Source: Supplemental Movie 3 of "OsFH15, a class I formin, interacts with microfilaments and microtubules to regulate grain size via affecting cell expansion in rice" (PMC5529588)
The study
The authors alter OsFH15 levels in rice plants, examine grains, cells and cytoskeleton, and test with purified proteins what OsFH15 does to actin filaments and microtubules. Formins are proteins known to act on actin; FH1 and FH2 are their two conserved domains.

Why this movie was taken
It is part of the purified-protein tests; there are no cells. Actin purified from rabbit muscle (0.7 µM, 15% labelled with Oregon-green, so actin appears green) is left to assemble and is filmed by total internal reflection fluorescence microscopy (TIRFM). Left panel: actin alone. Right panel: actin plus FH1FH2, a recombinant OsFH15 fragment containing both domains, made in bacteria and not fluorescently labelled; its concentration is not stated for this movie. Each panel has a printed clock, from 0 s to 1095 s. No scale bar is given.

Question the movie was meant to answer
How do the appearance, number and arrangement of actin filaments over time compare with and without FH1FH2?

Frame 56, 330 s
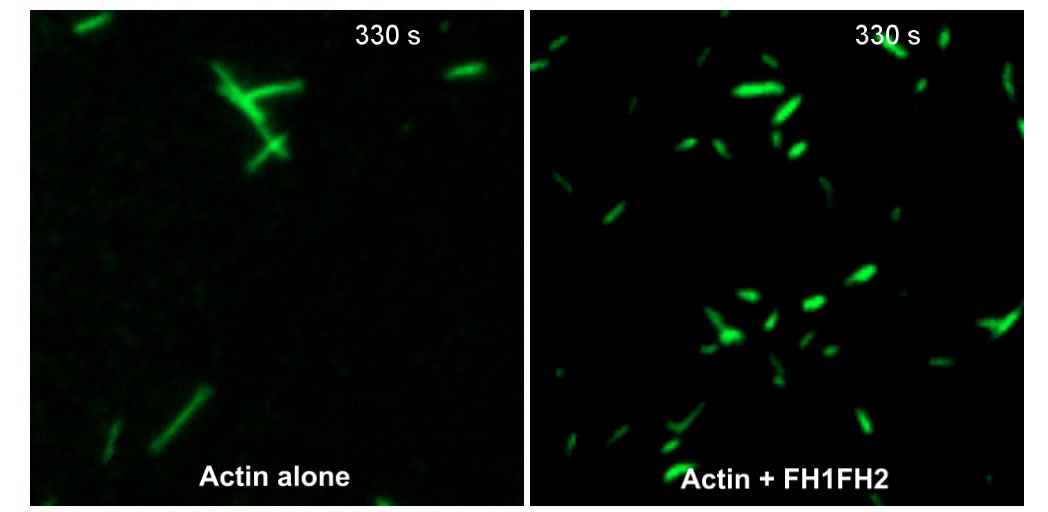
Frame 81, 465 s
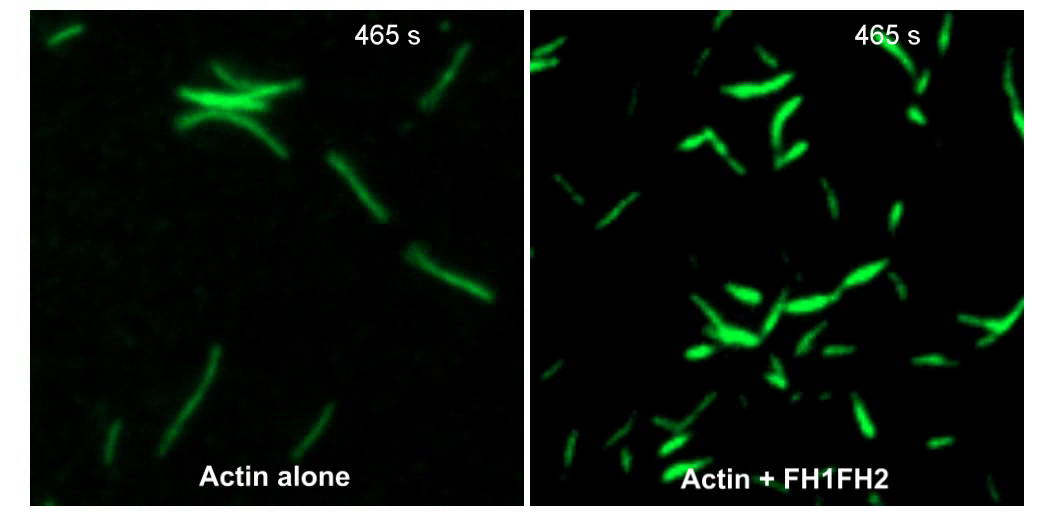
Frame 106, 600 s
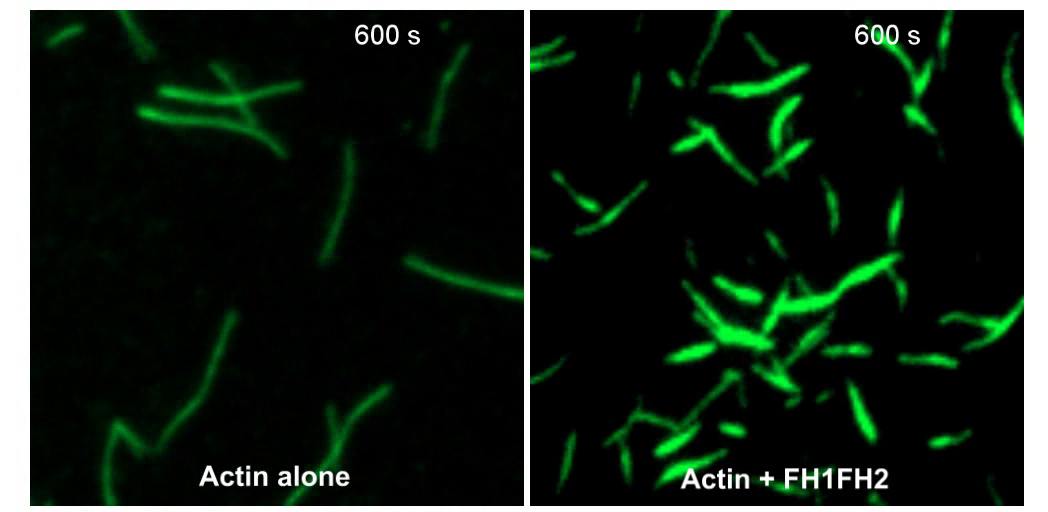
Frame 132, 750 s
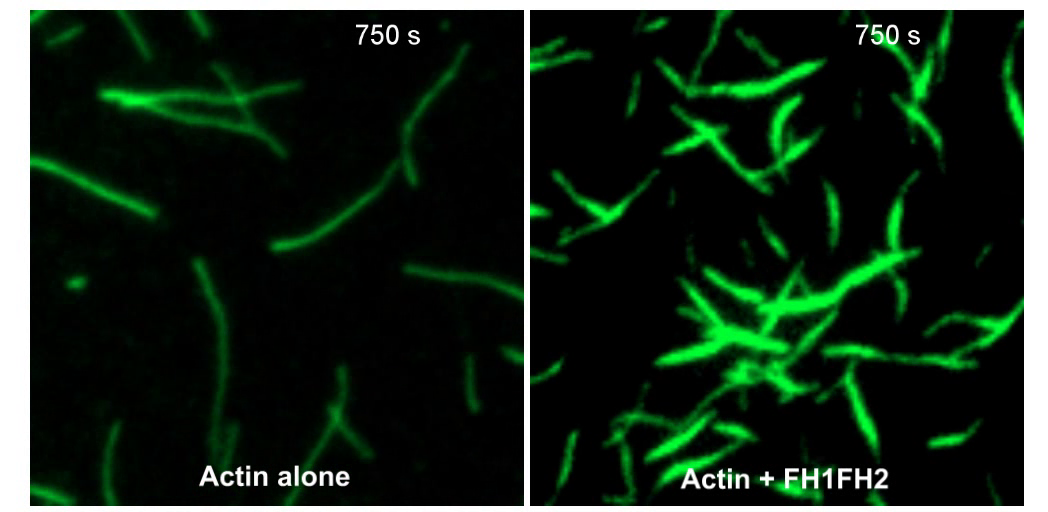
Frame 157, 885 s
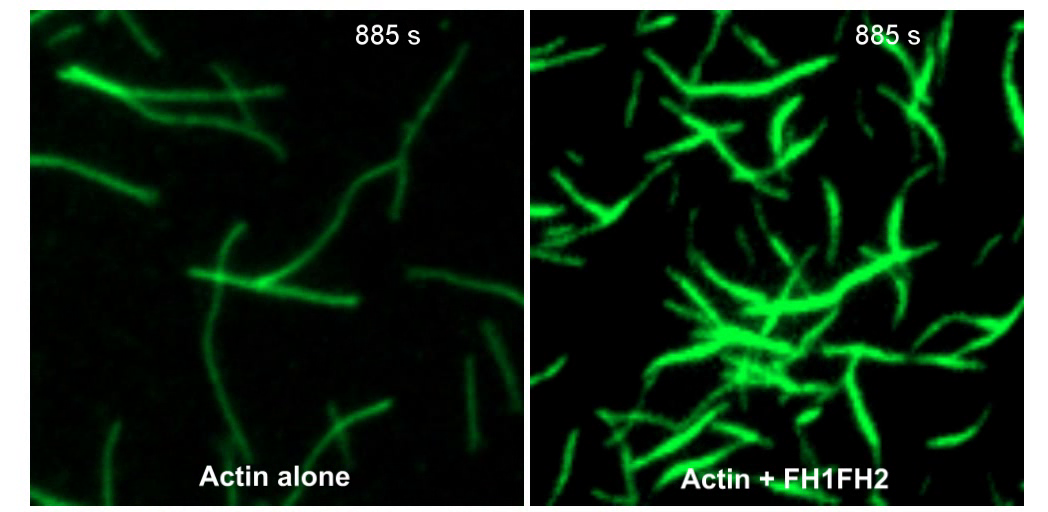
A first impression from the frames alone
A thin joint between two rods fills in until it is almost as thick as the rods. Seen: at about 390–420 s the rods approach through thin tips, and at 420–465 s only a narrow, dimmer link joins them. By about 600–705 s the link is nearly as thick and bright as the cores. Inference: end-to-end annealing of single tips would leave a thin joint. Filling suggests that tips grow past one another and associate side by side, or that more filaments are recruited there, so this favours overlap over annealing, a choice the notes left open. Display saturation may exaggerate the filling.

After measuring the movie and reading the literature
Gap between two actin bundles fills in
When two small actin bundles grown with a rice formin met end to end, the faint link between them truly filled in over about five minutes, but about half of the bundle ends we checked away from such a meeting point brightened in a similar way, so ordinary bundle growth past the contact explains most of it.

What cannot be decided comes first. Whether individual tips overlap needs two-colour actin or calibrated raw intensities; neither exists here, so that part of the reader's interpretation stays untested.

The observation itself is real at the one joint named. Two bright rods in the FH1FH2 field are separated by darkness until about 387 s and joined by a weak link at about 400 s. From 430 to 468 s the link holds at 650-715 units, 6.5-8 px wide. It then climbs to 1972 units at 600 s and 2783 at 705 s, widening to 11.5 px beside cores of 14-17 px.

Saturation does not create this. The cores are clipped from about 350 s, but the joint is not until about 655 s, and it is brighter than the cores' halo at the same distance. Clipping does exaggerate the final similarity. There is no drift.

A permanently thin, annealed joint would have stayed at the first plateau, so more actin must come to lie across it. Fronts of brightness advance from both sides after contact. This agrees with side-by-side association. It does not tell how the first link formed: an annealed tip could later have been covered.

Nor does filling need a joint. Of 12 ends of other rods that do not plainly run into a neighbour, 6 filled to 2000 units throughout, 2 partly and 4 not at all. The two ends with a dark gap ahead at every sampled position took 81-190 and 180-373 s, against 67-210 s at the joint. Staggered growth of bundled filaments therefore covers most of it. Against that, the joint became brighter after 275 s (2560-3433 units) than those two ends (1613-2610), which leaves room for two rods adding up or for recruitment. A quick jump on one flank looked like zippering, but 4 of 14 other ends jumped faster.

Five other contacts in the movie all brightened at least about 2.5-fold by 1060 s, but only one filled past 2000 units within about five minutes and two stayed flat for about 200 s. The two other movies offer no usable joint.

The source paper uses the movie to say that the formin starts and bundles filaments; Figures 4-7 and Supplemental Figures 7 and 9 do not show the joint. The nearest paper, on OsFH3, remarks that with OsFH15 connected ends continue to elongate; fascin bundles also coalesce while growing. What is left as new is the measured filling of one joint, a modest addition.

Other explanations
(1) Sideways zippering of a tip, or recruitment of filaments at the joint: ~27% together. For: the joint ends brighter than the two clear free ends; a ~10 px stretch on the left flank rose fast at 405-472 s. Against: that speed (0.29-0.31 px/s) is not exceptional; 4 of 14 other ends had two-frame jumps of 0.37-0.95 px/s and the right rod's outer end reached 0.25. (2) End-to-end annealing with a permanently thin joint: ~3%, contradicted by the rise beyond the plateau. Annealing as the FIRST link, later covered by other filaments, is not excluded, so filling does not show how the link formed. (3) False fill from blur, halo or saturation: ~5%; contradicted for 430-600 s by unclipped integrals and lateral fall-off, but clipping exaggerates the match after ~650 s. (4) Vertical settling into the TIRF field: ~5%; in-plane drift is nil, height is untested.

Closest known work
Nearest: PMC8706662 (opened; rice formin OsFH3), which says connected ends stop elongating with OsFH3 plus profilin, 'unlike in the presence of OsFH15, where connection ends continue to elongate' (its ref 33, not checked). Same: this formin, growth continuing after ends connect. Left as new: the measured filling of one joint. PMC9479110 (opened; fascin in TIRF): elongating bundles connect, bundles mix single and multi-filament stretches, intensity rises as crosslinking spreads. Different: fascin, parallel polarity, no end-to-end filling kinetics. PMC5529588 (source, opened): bundling in general.

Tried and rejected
Counting filaments by intensity steps: repeated frames and no single unit among dim stretches (about 280, 500, 1050). Mirrored free end as a sum-versus-maximum overlap test: inconclusive. Left outer end of the left rod as a control: it meets another rod. Fixed stretches in actin alone: those filaments move. Claim that the joint's fast flank was 2.5-5 times faster than ordinary fronts: withdrawn, since comparable jumps occur at other ends. Claim that free ends fill faster than the joint: withdrawn. Saturation fractions in a check include white text and are not used.

